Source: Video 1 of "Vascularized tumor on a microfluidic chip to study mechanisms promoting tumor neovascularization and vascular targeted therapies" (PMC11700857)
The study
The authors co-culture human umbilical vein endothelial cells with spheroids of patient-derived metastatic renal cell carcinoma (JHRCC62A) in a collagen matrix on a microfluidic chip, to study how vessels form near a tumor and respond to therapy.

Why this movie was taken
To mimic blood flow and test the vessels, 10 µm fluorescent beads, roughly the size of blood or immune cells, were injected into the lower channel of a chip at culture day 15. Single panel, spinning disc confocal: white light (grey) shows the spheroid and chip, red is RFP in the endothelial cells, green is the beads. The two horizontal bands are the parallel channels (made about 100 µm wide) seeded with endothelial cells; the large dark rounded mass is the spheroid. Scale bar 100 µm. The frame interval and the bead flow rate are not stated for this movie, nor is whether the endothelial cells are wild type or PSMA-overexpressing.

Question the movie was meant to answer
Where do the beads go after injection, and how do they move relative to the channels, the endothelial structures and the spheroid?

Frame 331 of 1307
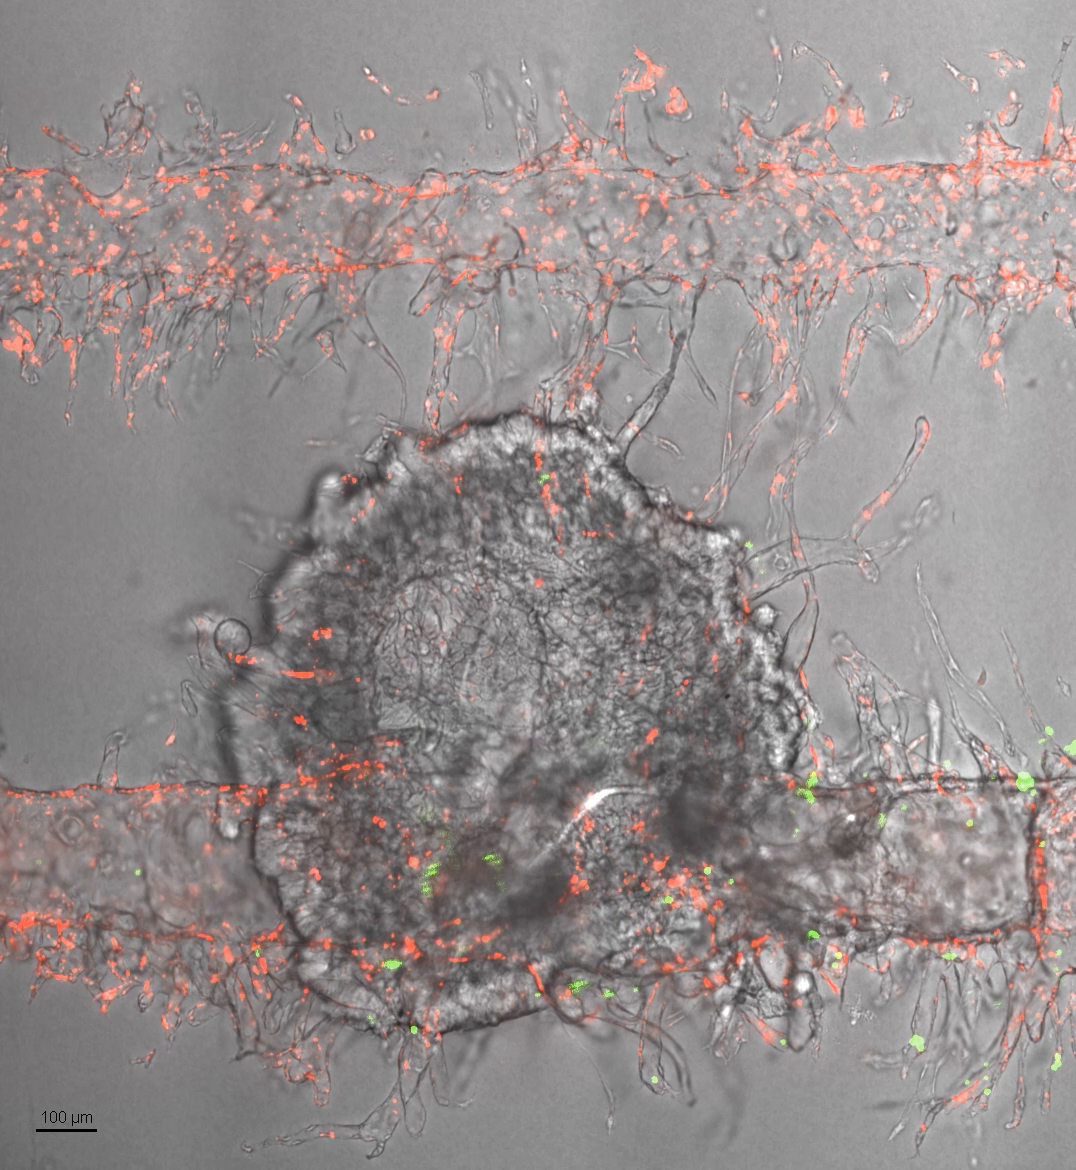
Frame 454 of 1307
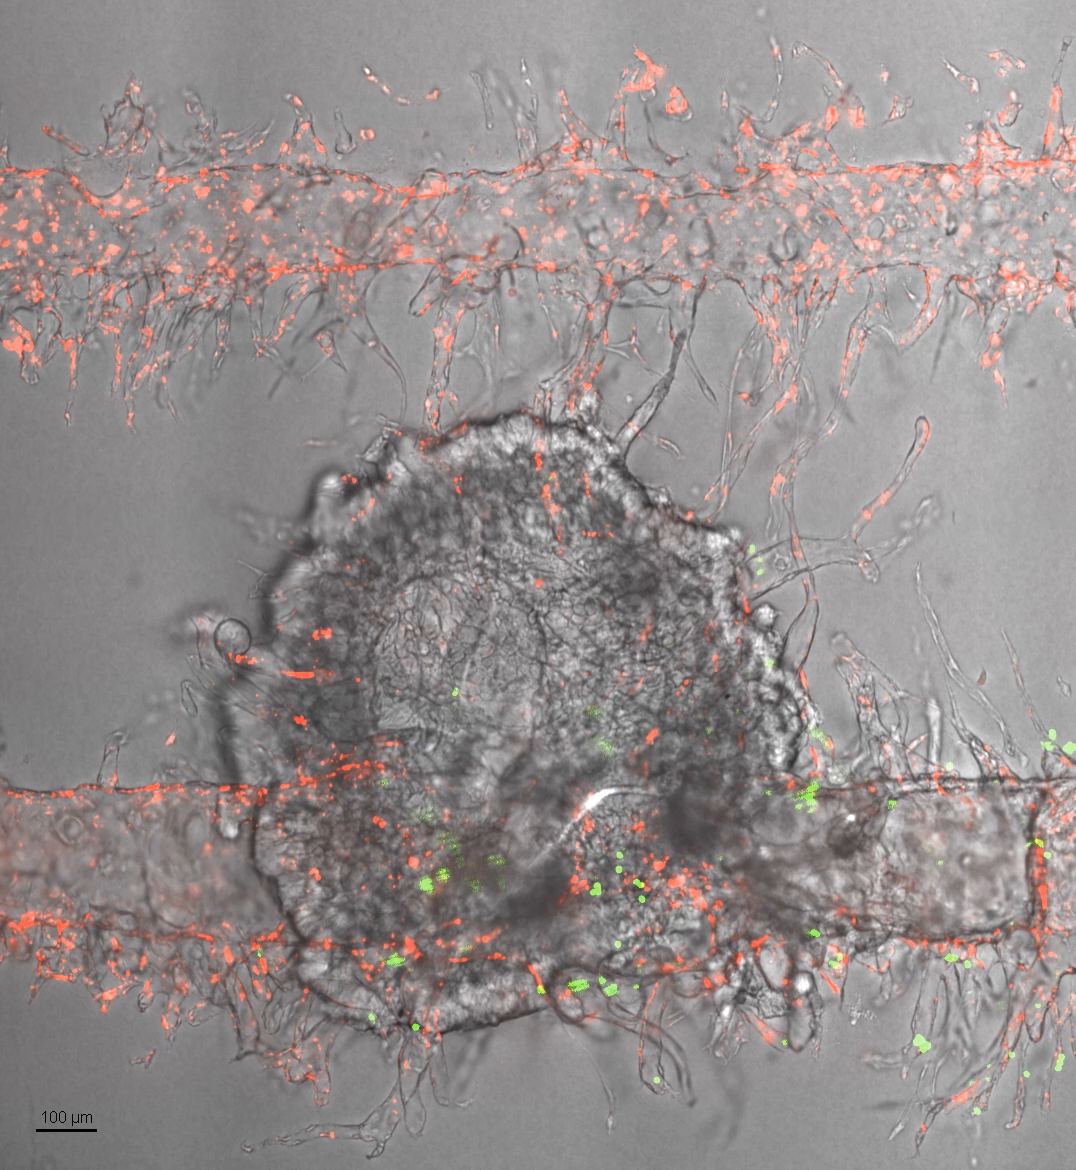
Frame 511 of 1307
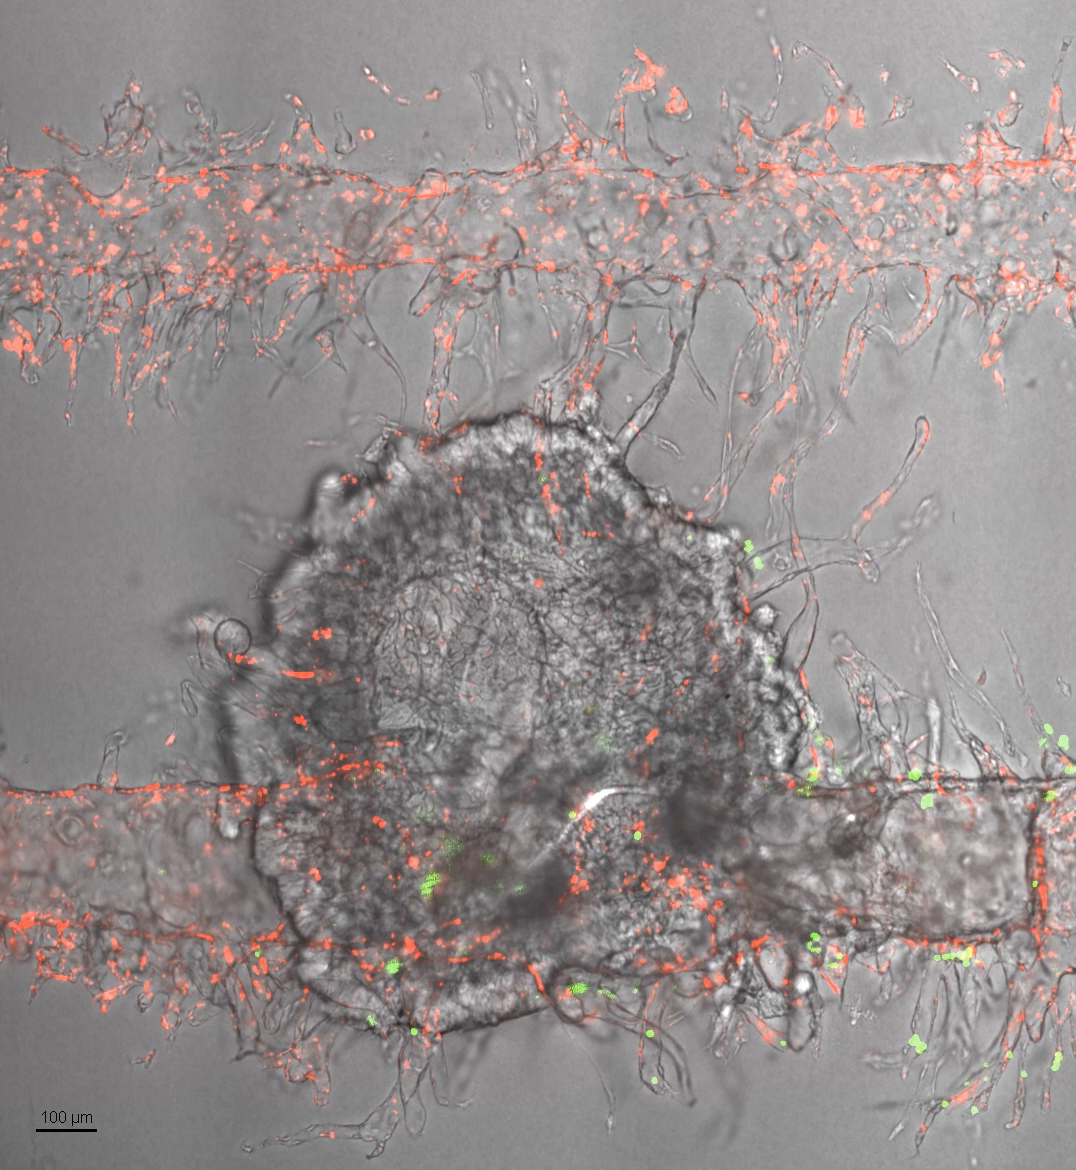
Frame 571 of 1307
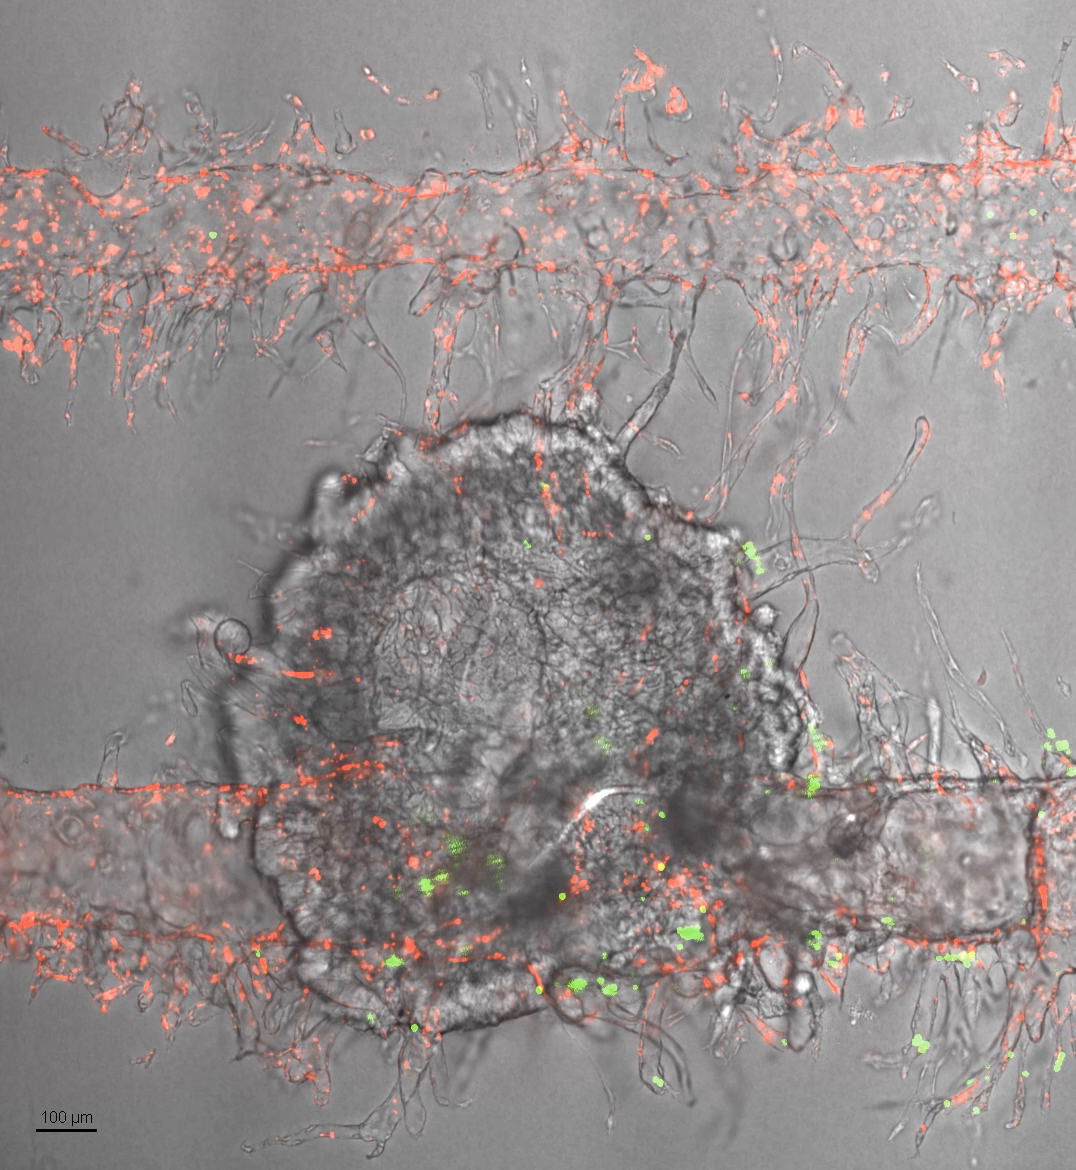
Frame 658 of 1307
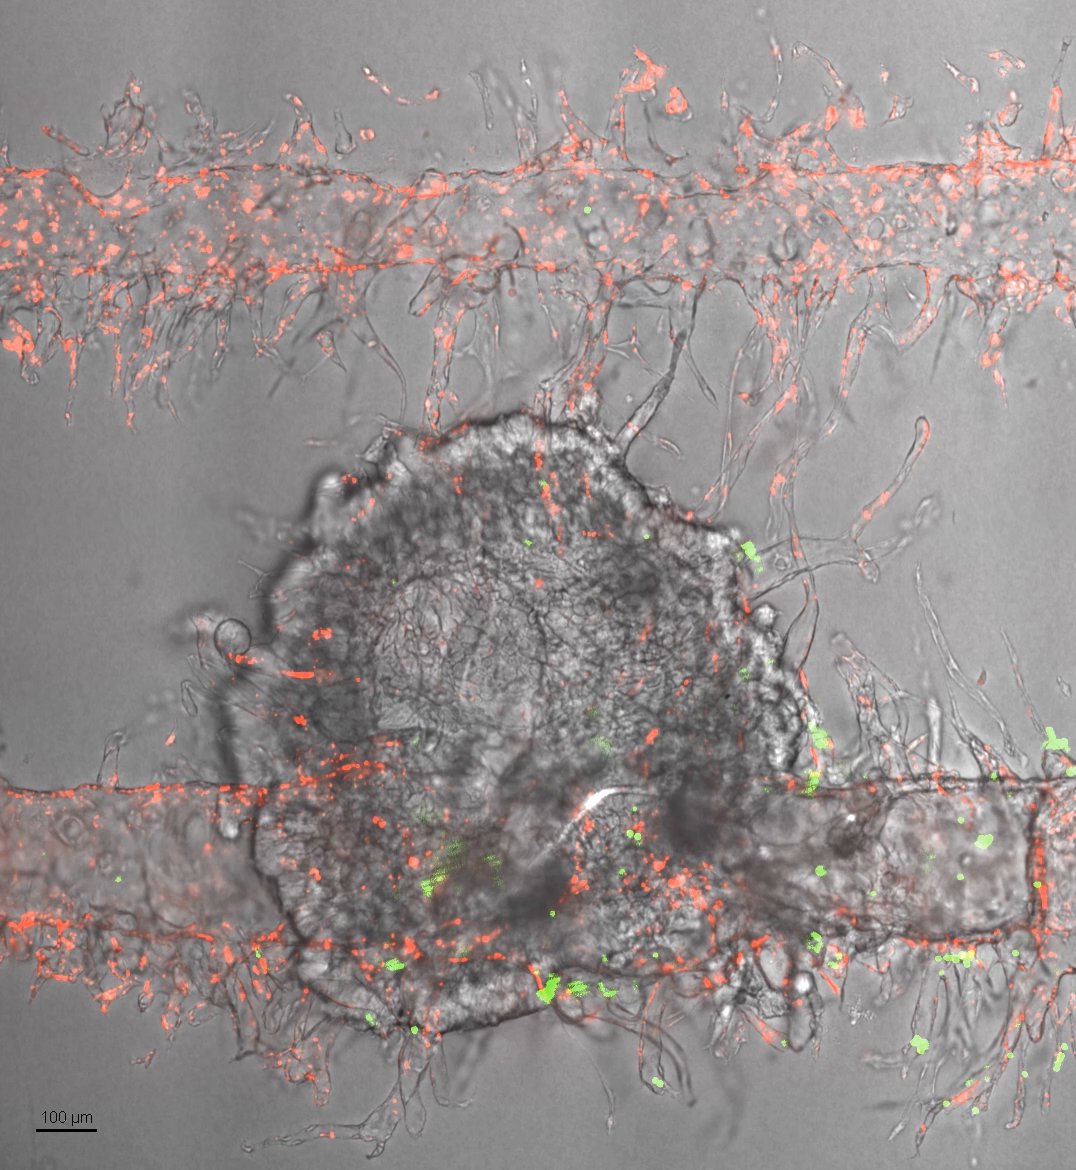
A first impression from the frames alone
Cluster where upper-channel sprouts meet the tumor may mark a connection too narrow for cell-sized beads. A cluster builds close to where upper-channel sprouts touch the tumor, well above the lower channel, and a bead moves about 110 µm to join it (928-934). Beads stop there and none is seen continuing along a sprout. Sustained flow needs an outlet, so fluid may leave through a connection narrower than 10 µm, with the cluster acting as a filter cake. A blind pocket filled by pulses, or drainage into collagen, would look the same. A partial link would matter because fluid and drug could cross where cells cannot.

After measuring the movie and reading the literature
Tumor-edge bead pile moves with flow pulses
Cell-sized beads do pile up at the tumor's upper-right edge near sprouts from the opposite channel, but the pile shifts and largely recoils in step with bead piles on the side that faces no opposite channel, so the movie gives no evidence of a hidden narrow connection, although it cannot rule one out.

The tests that would decide the proposed narrow connection cannot be run here: no small tracer was imaged with the beads, and there is no lumen stack or pressure record. What follows is one chip and one run.

The observation is mostly right. Beads of 10 µm build a cluster at the upper-right tumor margin, ~350 µm above the lower channel, from frame ~151 to ~15 bead-equivalents. The one resolved bead run, ~107 µm, ends in it. Bridging sprouts never exceed 8 grey levels over background, against 231 in the cluster. One correction: two beads lodge farther along the margin, so the cluster is not the last place beads can reach.

The interpretation has no positive support. Three clusters below the lower channel, where no opposite channel lies, collect 3.6-12.1 bead-equivalents, so accumulation does not require a link upward. Bead groups also move together: relative to one lower group, 4 of 4 upper groups shift oppositely and 3 of 3 other lower groups shift the same way. Among 51 lodged spots, 15 of 15 above the channel move up and 16 of 16 at lower left and center move down. Vertical stage drift cannot do that. A soft bed swelling with injection pulses can.

Several measurements limit this. Recoil is nearly complete vertically over seven large pulses, but about three quarters in the 14-pulse mean, and some spots near the channel stay displaced. Ten of 12 lower-right spots move slightly up, 48 of 51 shift left, and cluster signal drops ~16% at pulses, so a sideways jolt or focus change may contribute. Step timing is weak: 6 of 8 follow a pulse, but windows are wide and recoil changes area. The cluster grows overall, so some fluid leaves. Collagen could take it, since fluorescein enters the gel broadly on another chip, but that is a diffusing small molecule at day 5. Grey and red layers are probably one snapshot, so walls were never seen to move. A link under 10 µm, and a cleft between tumor and gel, both remain possible.

The source paper already shows the cluster: Fig. 3B and S9 arrows, Fig. 3D tracks, and the Fig. 3C legend saying beads became lodged. Bead entry into sprout lumens and tracer tests of bridging sprouts are established. What is left is small: bead entry here shows an open path, not through-flow, and lodged beads move together with the pulses.

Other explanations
1. Link narrower than 10 µm to an upper-channel sprout (about 15%). For: position beside sprout bases, net growth, incomplete recoil. Against: 3 clusters form without an opposite channel; 2 beads lodge farther on; no bead in any sprout. The last does not count against a narrower lumen, and recoil can coexist with a leak. Not excluded.
2. Cleft between spheroid and collagen rather than an endothelial lumen (about 20%, can overlap the main account). For: dim transit beads scattered along the margin (x 680-745, y 600-745). No lumen marker or stack either way.
3. Motion artefact. Vertical shift or drift alone is excluded because spots above and below move oppositely (15/15 and 16/16). A horizontal jolt (48/51 leftward) and focus change are not excluded. The cluster itself is in the green-only movie and is not an artefact (<3%).
4. Upper-channel beads crossing the bridge (<5%). After 13 gaps, the first upper-channel beads appear at x 773-1067 in 12 and x 15 in 1; 0 of 13 at x 400-720. Against certainty: first sightings at x 773 and 788 are well inside the field, some bridging sprouts may join the channel at similar x, and frames are sampled every third. In the sprouts themselves, no bead was detected.

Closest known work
Nearest: PMC11700857 (source, opened), which already shows and names the lodged beads at this spot. Left as new: only the synchronous shift and partial recoil of lodged beads, on one chip.
PMC8184799 (opened, passages): 4 µm beads entered sprout lumens from the parent channel by gravity and distance along the lumen was measured. Same: beads mark an open path. Differs: synthetic gel, no tumor, no pulses.
PMC8876009 (opened, passages): dextran and 6 µm particles tested flow along sprouts bridging two channels; dextran crossed. Same: the test this finding needs. Differs: link demonstrated, fibrin, no spheroid.
PMC10873332 (opened, passages): 1 µm beads passed a network around spheroids, and beads accumulated in organoid vessels after overnight perfusion. Differs: smaller beads, true perfusion.
PMC2963609 (not opened; abstract opening): blind-ended vessels are typical of VEGF-induced angiogenesis.
No report of bead recoil was met in 7 searches and these passages; that is not proof of absence.

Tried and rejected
Faint beads along bridging sprouts: none found, while the same measure finds the cluster. Drift from bright field: uninformative because that layer is probably frozen. Smooth fall of displacement with distance as a zoom test: not clean, so not relied on. Full recoil as proof of a dead end: dropped, because recovery is incomplete by other measures. Arrival timing as proof of pulse drive: dropped to weak (6 of 8, confounded by recoil). '40 s' in Fig. S9 was not used as a clock, since it may be playback time. A Video 3 line joining the cluster to a bead farther along may be a linking error and was not used. A check ran out of memory and was redone as a check.

